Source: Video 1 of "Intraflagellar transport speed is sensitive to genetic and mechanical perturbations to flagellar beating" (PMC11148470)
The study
The authors use live fluorescence microscopy of Leishmania mexicana promastigotes, parasites with a single flagellum, to follow IFT trains, the protein complexes that motor proteins carry along the flagellum, and ask how IFT relates to flagellar beating.

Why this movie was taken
It compares fluorescent tags and ways of keeping the flagellum still. Five columns, one example cell each: adhered IFT52::eGFP; adhered mNG::IFT172; adhered 3×mNG::IFT172 (three mNeonGreen copies); adhered 3×mNG::IFT172 ΔPF16; free 3×mNG::IFT172 ΔPF16. ΔPF16 lacks a central pair protein needed for beating, so is genetically paralysed. Adhered cells were washed in PBS and stuck to glass; free cells were in growth medium. Greyscale is the tagged IFT protein, in widefield epifluorescence. Row 1: field of view; row 2: digitally straightened flagellum; row 3: kymograph of the whole recording (position along flagellum across, time downward), with a white line marking the current time. Filmed at 2.5 Hz (IFT52::eGFP) or 5 Hz (others); printed clock 0 to 102000 ms. Scale bar 5 µm.

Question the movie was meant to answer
How does the tagged IFT signal look and move along the flagellum over time, and does this differ with the tag or the immobilisation method?

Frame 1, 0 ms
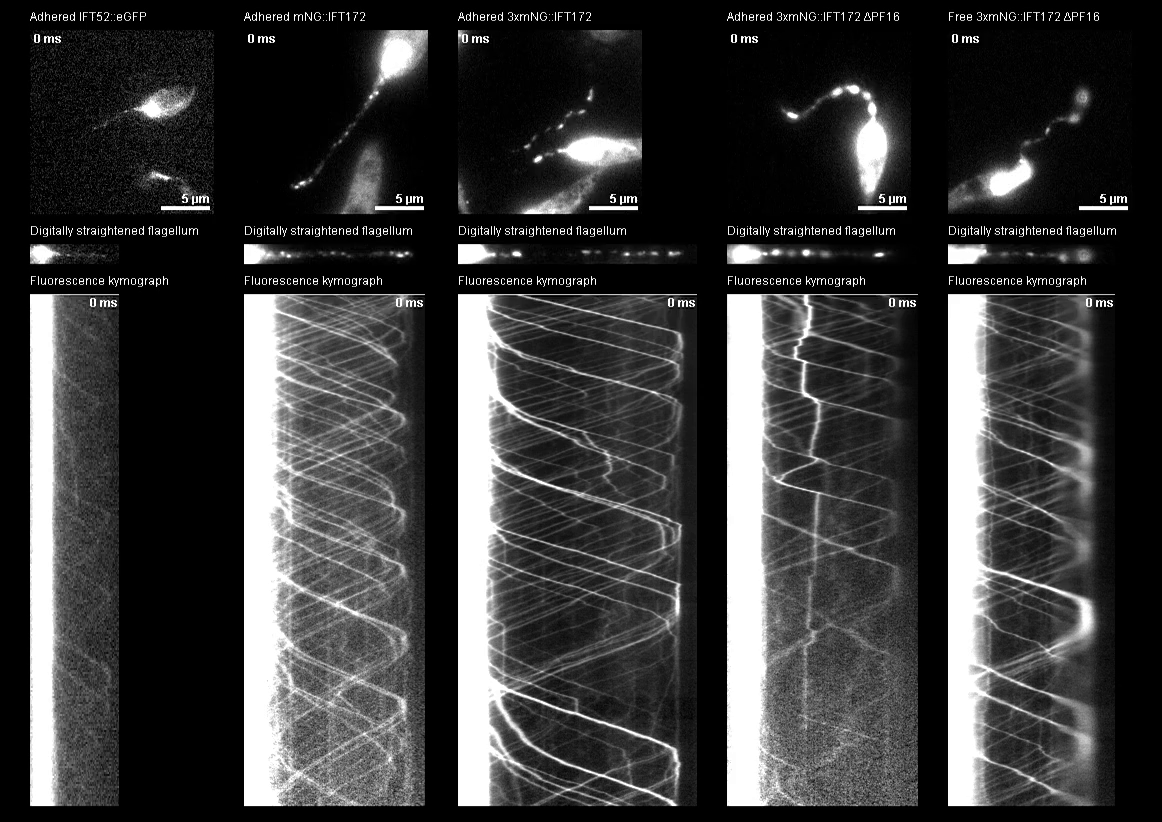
Each *Leishmania* promastigote maintains its single flagellum by IFT. In flagella generally, kinesin-2 carries trains out along the axoneme's doublet microtubules to the tip, where they are remodelled, and dynein-2 returns them to the base. IFT52 and IFT172 both belong to the IFT-B complex, so either tag should mark trains in both directions. The experiment asks whether tag choice, adhesion or genetic paralysis changes how this traffic appears.

At the start, all four IFT172 flagella already carry several trains, seen as separate puncta of unequal brightness, so cargo load or train size probably varies. A much larger IFT pool saturates the signal at the flagellar base and cell body. The IFT52::eGFP flagellum shows only faint specks, which may reflect weak labelling rather than few trains.

One frame cannot give direction, but the kymographs preview the whole recording. Bright tracks run from base to tip, pause there, and are answered by more numerous, fainter returning tracks, as expected if large anterograde trains break into smaller retrograde ones. Trains also run in the ΔPF16 flagella, so IFT does not need PF16-dependent beating. In the adhered ΔPF16 cell, one bright punctum near the base belongs to a nearly vertical track, probably a stalled train.

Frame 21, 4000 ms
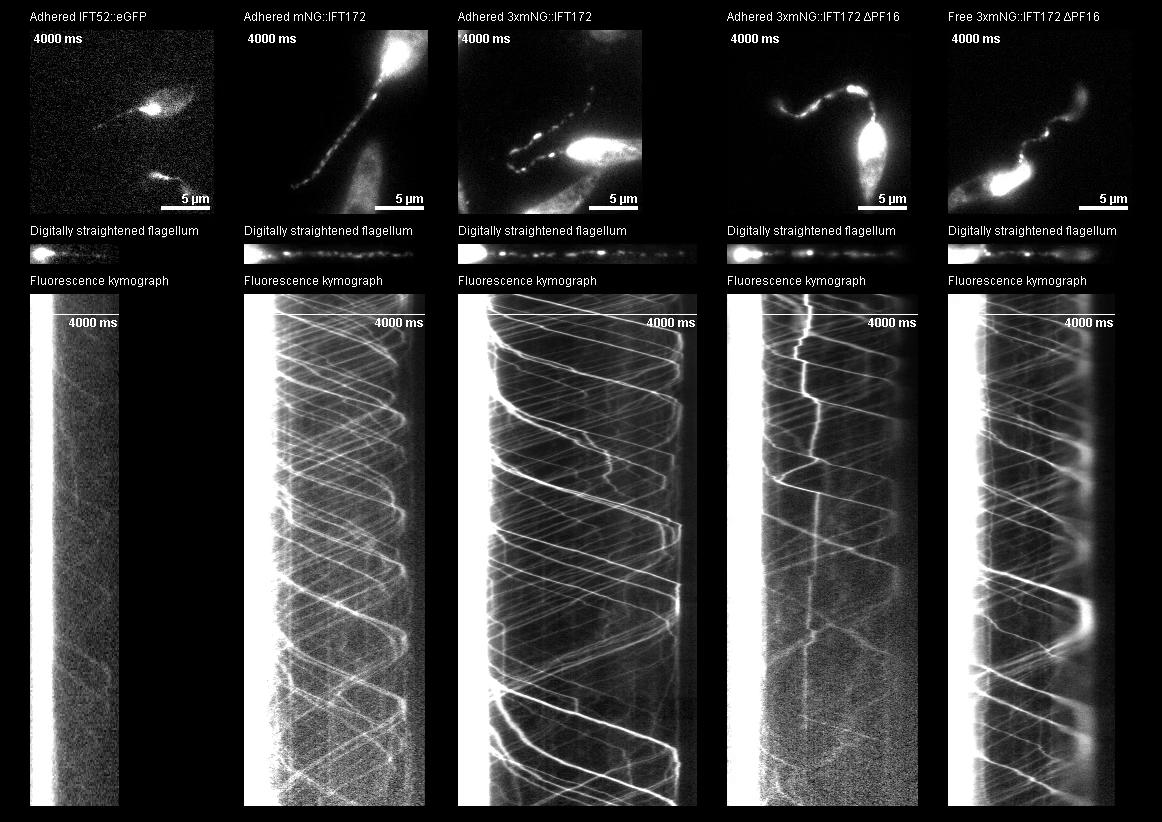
Motors now visibly carry IFT trains along the axoneme. In the adhered 3×mNG::IFT172 cell, the bright train that began about 2.5 µm from the base advances at a steady 2.2 µm/s, rounds the flagellum's tight bend without slowing and is about 11 µm out by 4 s. Its motors therefore keep their footing on curved doublets. A second bright train leaves the base behind it at about 3 s, so departures continue while the first is still under way.

In adhered ΔPF16, the bright punctum about 4 µm from the base barely moves, supporting a stall. A neighbouring train creeps up from the base side until the two nearly form one spot, either queuing behind it or overlapping on another doublet. More distal trains still run outward, so the obstruction is local. The bright distal punctum seen at the start is itself an arriving train: within about 1 s it runs its last 2 µm into the out-of-focus tip, where its IFT172 spreads into a blurred disc and then fades, by return, defocus or both.

IFT52::eGFP remains too faint to follow individual trains in single frames.

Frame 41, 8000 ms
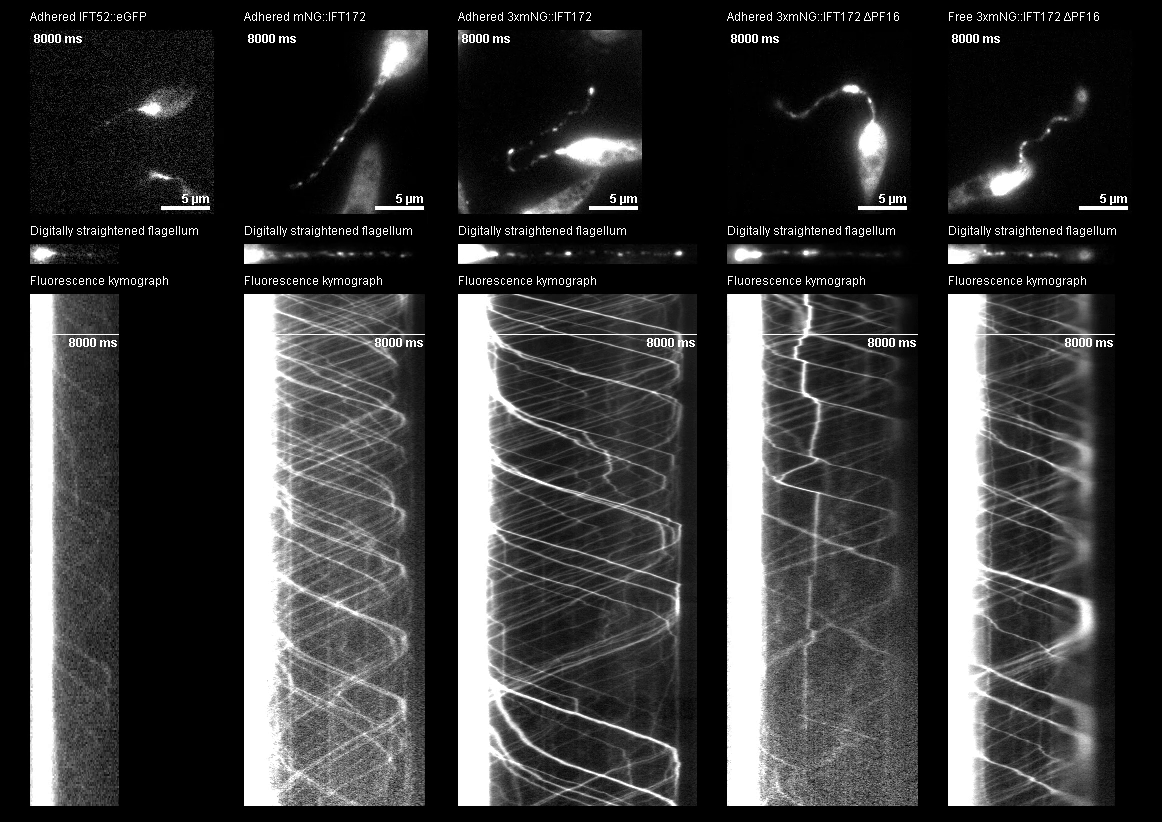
An anterograde IFT train has completed its trip and is now held at the flagellar tip. In the adhered 3×mNG::IFT172 cell, the leading bright train keeps moving at about 2.2 µm/s, its earlier speed. It reaches the tip at roughly 7.5 s and is still there at 8 s, an intact punctum in the same place. This is the dwell in which, in other flagella, kinesin-driven trains are dismantled and rebuilt for dynein-2. No breakup is visible yet, though fainter return tracks follow in the kymograph. Behind it, smaller trains occupy the proximal limb and bend and IFT172 begins to bulge from the basal pool, so tip arrival does not halt traffic.

In adhered ΔPF16, the large stalled punctum stays within about 0.4 µm of its place while other trains run past to the tip, again consistent with a local obstruction. In free ΔPF16, a train that left the base at about 1.5 s runs out at 1.7 µm/s and reaches the distal end near 7.5 s, just as the blurred tip signal rises. The brighter tip therefore reports delivered IFT172 rather than a change of focus. mNG::IFT172 trains keep moving, while IFT52::eGFP remains uninformative.

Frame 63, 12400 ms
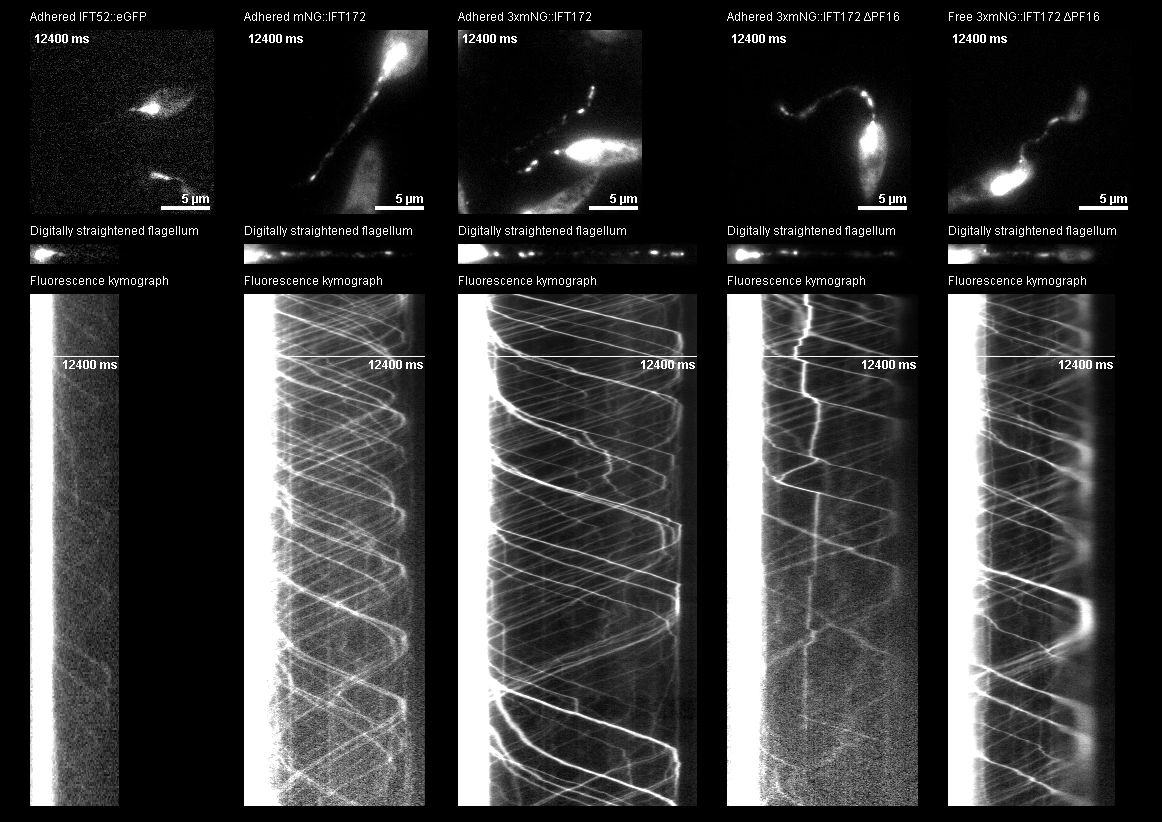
Tip turnover and fresh departures now overlap in the adhered 3×mNG::IFT172 flagellum. The train that docked at about 7.5 s stays at the tip for some 4 s, then its punctum dims, while fainter returning tracks leave the tip. This fits piecemeal remodelling into smaller dynein-driven trains, though the fragments cannot be traced individually. Kinesin meanwhile brings the next large train about 9 µm along the distal limb (about 2 µm/s), nearly to the tip. Two more bright trains emerge, slowly at first: IFT172 creeps only about 1 µm out from 7 to 9.5 s before they separate and speed up. Loading therefore does not wait for the tip to clear.

In adhered ΔPF16, the large stalled spot separates at about 8 s: one signal resumes its run tipward at 1.8 µm/s, while the brighter remainder slips about 1 µm back toward the base in two steps and stalls again. This supports a follower passing an obstructed train, although one train splitting is possible. The slippage suggests the stalled train is still intermittently pulled by dynein.

In free ΔPF16, the tip signal dims from about 9 s and several tracks run from the distal flagellum back toward the base, so part of the loss is IFT172 departing. Two more trains reach the tip region by about 12 s.

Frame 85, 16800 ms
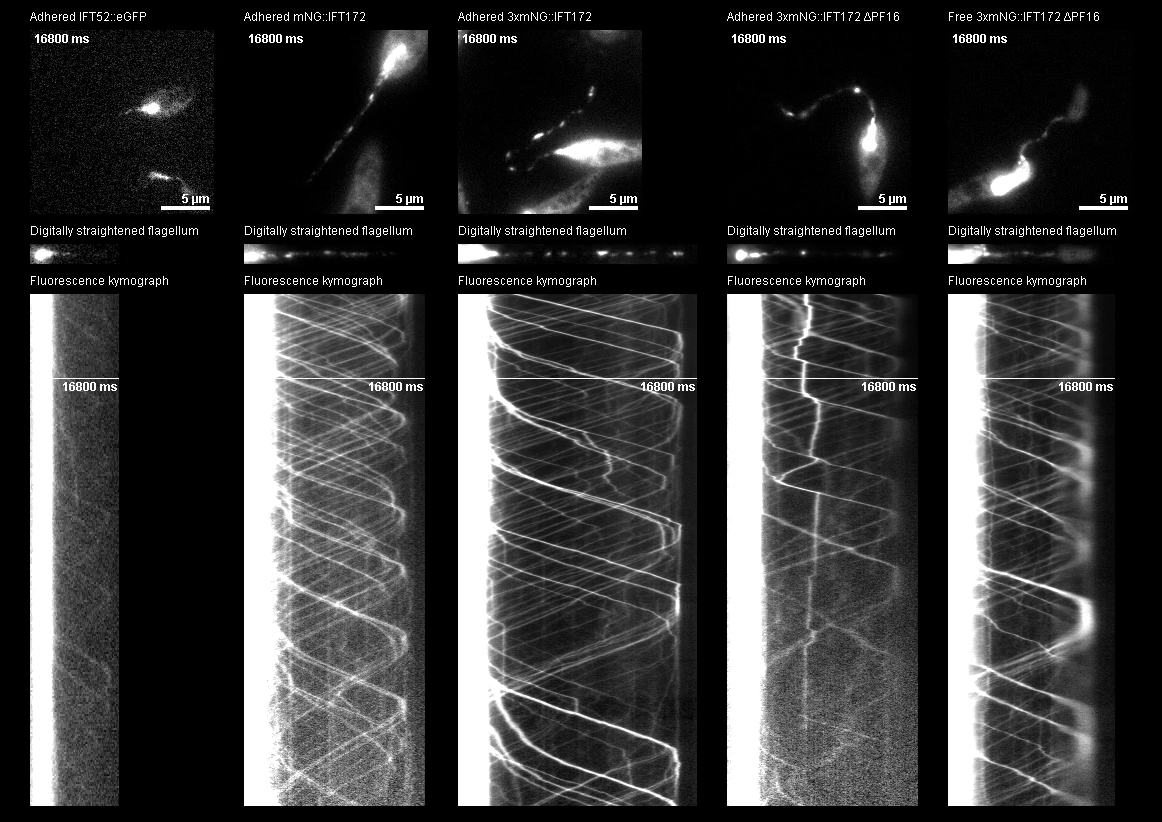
The adhered 3×mNG::IFT172 flagellum completes another delivery. The next large train reaches the tip at about 13.8 s, and an IFT172 punctum is still held there at 16.8 s, another dwell of several seconds. Behind it, the closely spaced pair that had just left the base travels about 8 µm (1.8 µm/s). The pair becomes one bright spot just past the bend at about 15.4 s, perhaps because the rear train catches up, although two trains on neighbouring doublets would also overlap there.

In adhered ΔPF16, a new train reaches the stalled one at about 12.8 s. The two move tipward as one spot for about 1 µm, then part: the newcomer runs on toward the tip at over 2 µm/s, and the stalled train stops again until 16.8 s. The tipward shift therefore comes with a passing kinesin-driven train, which probably drags its neighbour briefly or lends it motors, rather than from the stalled train recovering alone. The site still lets traffic through.

In mNG::IFT172 the tip punctum has gone, consistent with remodelling and return. In free ΔPF16, tip signal peaks at about 14 s as two trains arrive, then falls while a broad set of tracks heads baseward, another turnaround.

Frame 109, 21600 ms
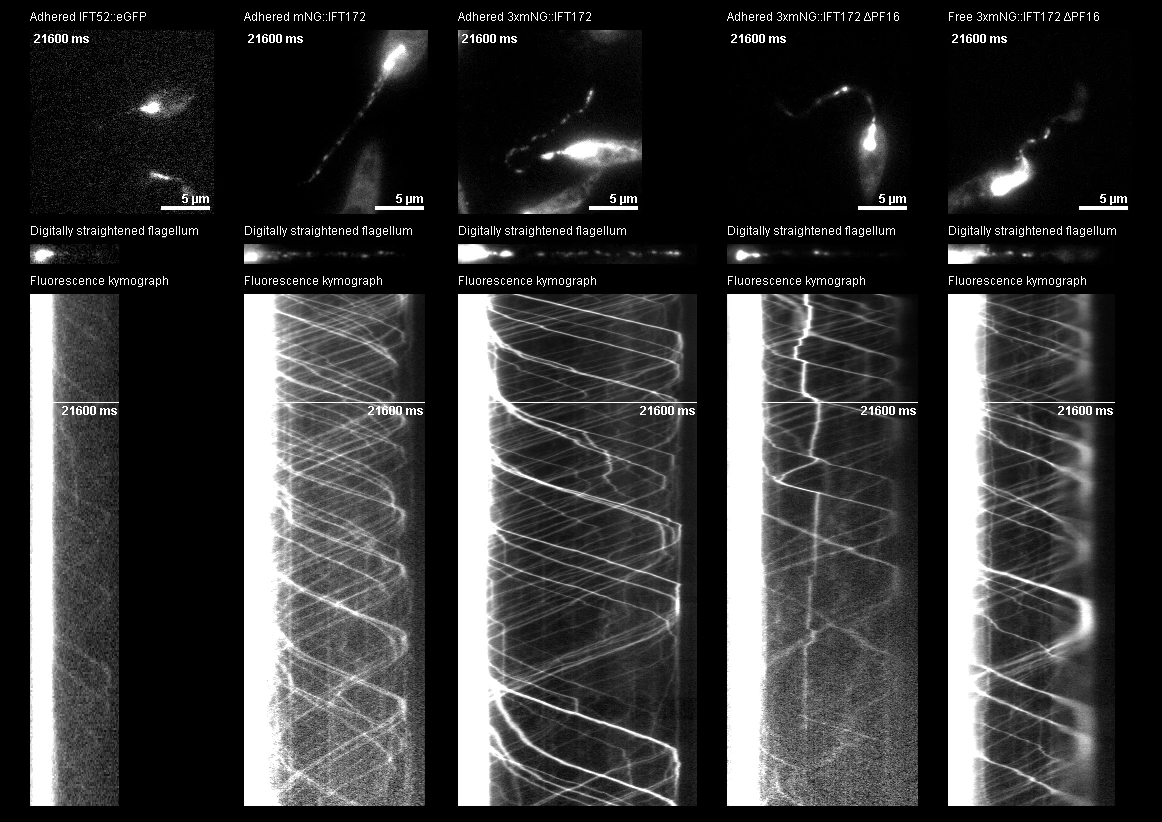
A very large IFT train leaves the base of the adhered 3×mNG::IFT172 flagellum while an earlier load finishes its run. IFT172 bulges out of the basal pool, creeping at only 0.2-0.4 µm/s from about 19 s, and by 21.6 s it is a separate, elongated punctum 1.5-2 µm out. It leaves far more slowly than trains cruise, perhaps because several trains are released together, or because kinesins are still engaging or crossing the flagellum's entry zone. The pair that had merged near the bend travels as one spot at about 1.8 µm/s, then separates again from about 20 s, shortly before the tip. The leader docks by 21-21.5 s. Both trains evidently kept their identity while they overlapped, as expected for neighbours sharing or lying beside one track.

In adhered ΔPF16, a follower meets the stalled train at about 19.6 s. The stalled punctum then shifts about 1.5 µm tipward by 22 s, and a weaker signal runs on ahead. This repeats the encounter near 13 s, so followers probably drag or loosen the tethered train as they pass, though the two could exchange material.

In free ΔPF16, trains that left the base at about 17 and 19 s are already in the middle and distal flagellum, so loading continues without PF16 or adhesion. IFT52::eGFP gives a faint outward track between about 16 and 22 s, at roughly 0.7 µm/s.

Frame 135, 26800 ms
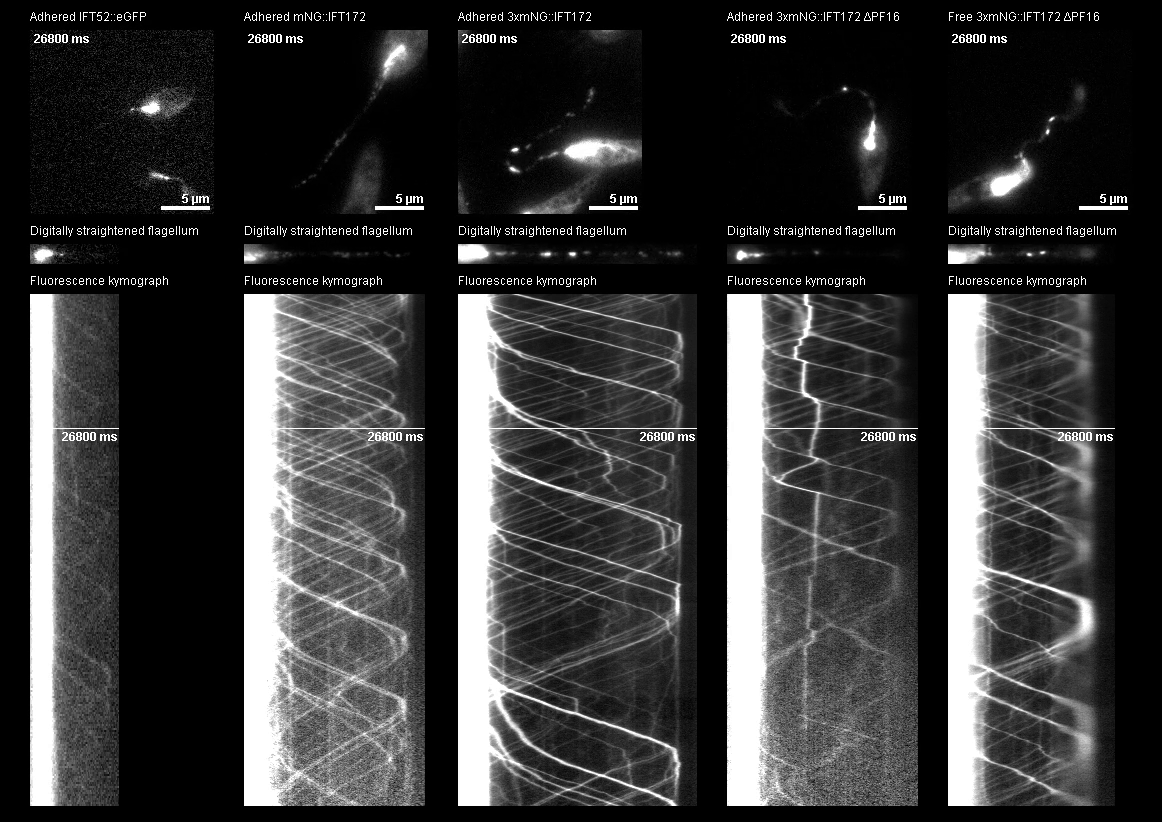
The oversized IFT cargo leaving the base of the adhered 3×mNG::IFT172 flagellum proves to be at least two trains. It elongates as it moves out. By 25 s it has resolved into two bright puncta about 1.6 µm apart, and by 26.8 s the follower is at the bend and the leader just past it, about 6 and 9 µm from the base. This favours several trains released almost together, although one long train breaking up is possible. The load moves at no more than about 1 µm/s until 24 s. The leader then speeds up to 1.6-1.9 µm/s, but the follower manages only 1-1.5 µm/s, so the gap widens and the two do not share one pace. The slowest phase is confined to the proximal flagellum, where motors may still be engaging or trains crowding. At the tip, IFT172 puncta persist, consistent with another dwell.

In adhered ΔPF16, the stalled train stays put after its shift, while the weaker signal reaches the tip near 25 s. This strengthens the case for local tethering with passage still open.

In free ΔPF16, bright trains have moved into the mid-flagellum, so transport beyond the base also continues without adhesion.

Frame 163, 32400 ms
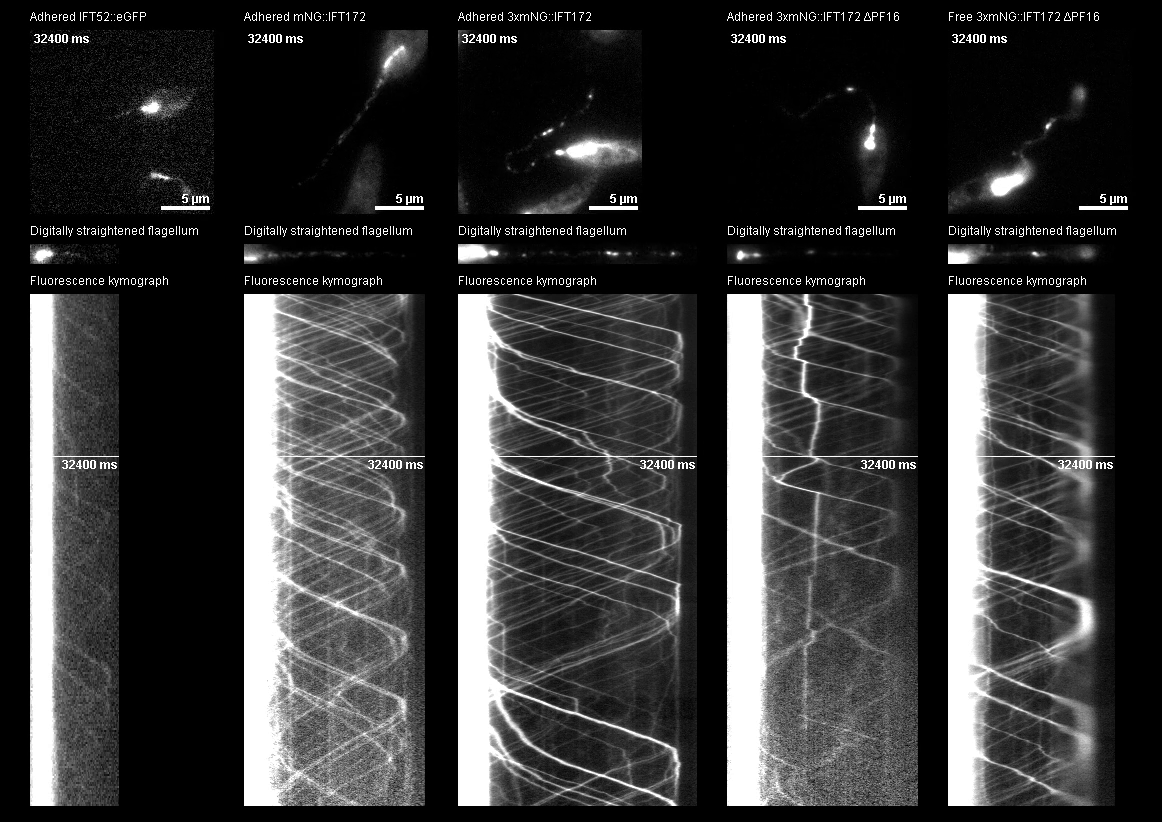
The leading train of the large pair in the adhered 3×mNG::IFT172 flagellum splits on the way. About 9.5 µm from the base, just past the bend, it divides at roughly 27.7 s: a bright part runs on at 1.9 µm/s and reaches the tip region by 32 s, while a second part drops behind at 0.4 µm/s and nearly halts about 12 µm out by 32 s. The pair's follower also hesitates for about a second, 8.5-9 µm out at 29 s, then resumes at 1.3-1.6 µm/s and catches the dropped part at 32 s. One train may have broken, or two overlapping trains may have parted when one stalled. Pausing is therefore not confined to the entry zone or to ΔPF16. A local snag near the bend, crowding or weakened motor engagement could cause it, but trains still get past.

In adhered ΔPF16, the stalled train drifts steadily baseward by about 0.8 µm, as a new follower closes on it. With no train pushing it outward, dynein may be pulling slowly.

In free ΔPF16, the mid-flagellum trains deliver their IFT172: tip signal more than doubles at 29-30 s as they arrive, although the tip is still blurred. A following bright train advances about 3.3 µm from 29.6 to 32.4 s (1.2 µm/s), slower than the leader in the adhered 3×mNG::IFT172 cell. One train cannot show whether the mutation or the immobilisation method matters.

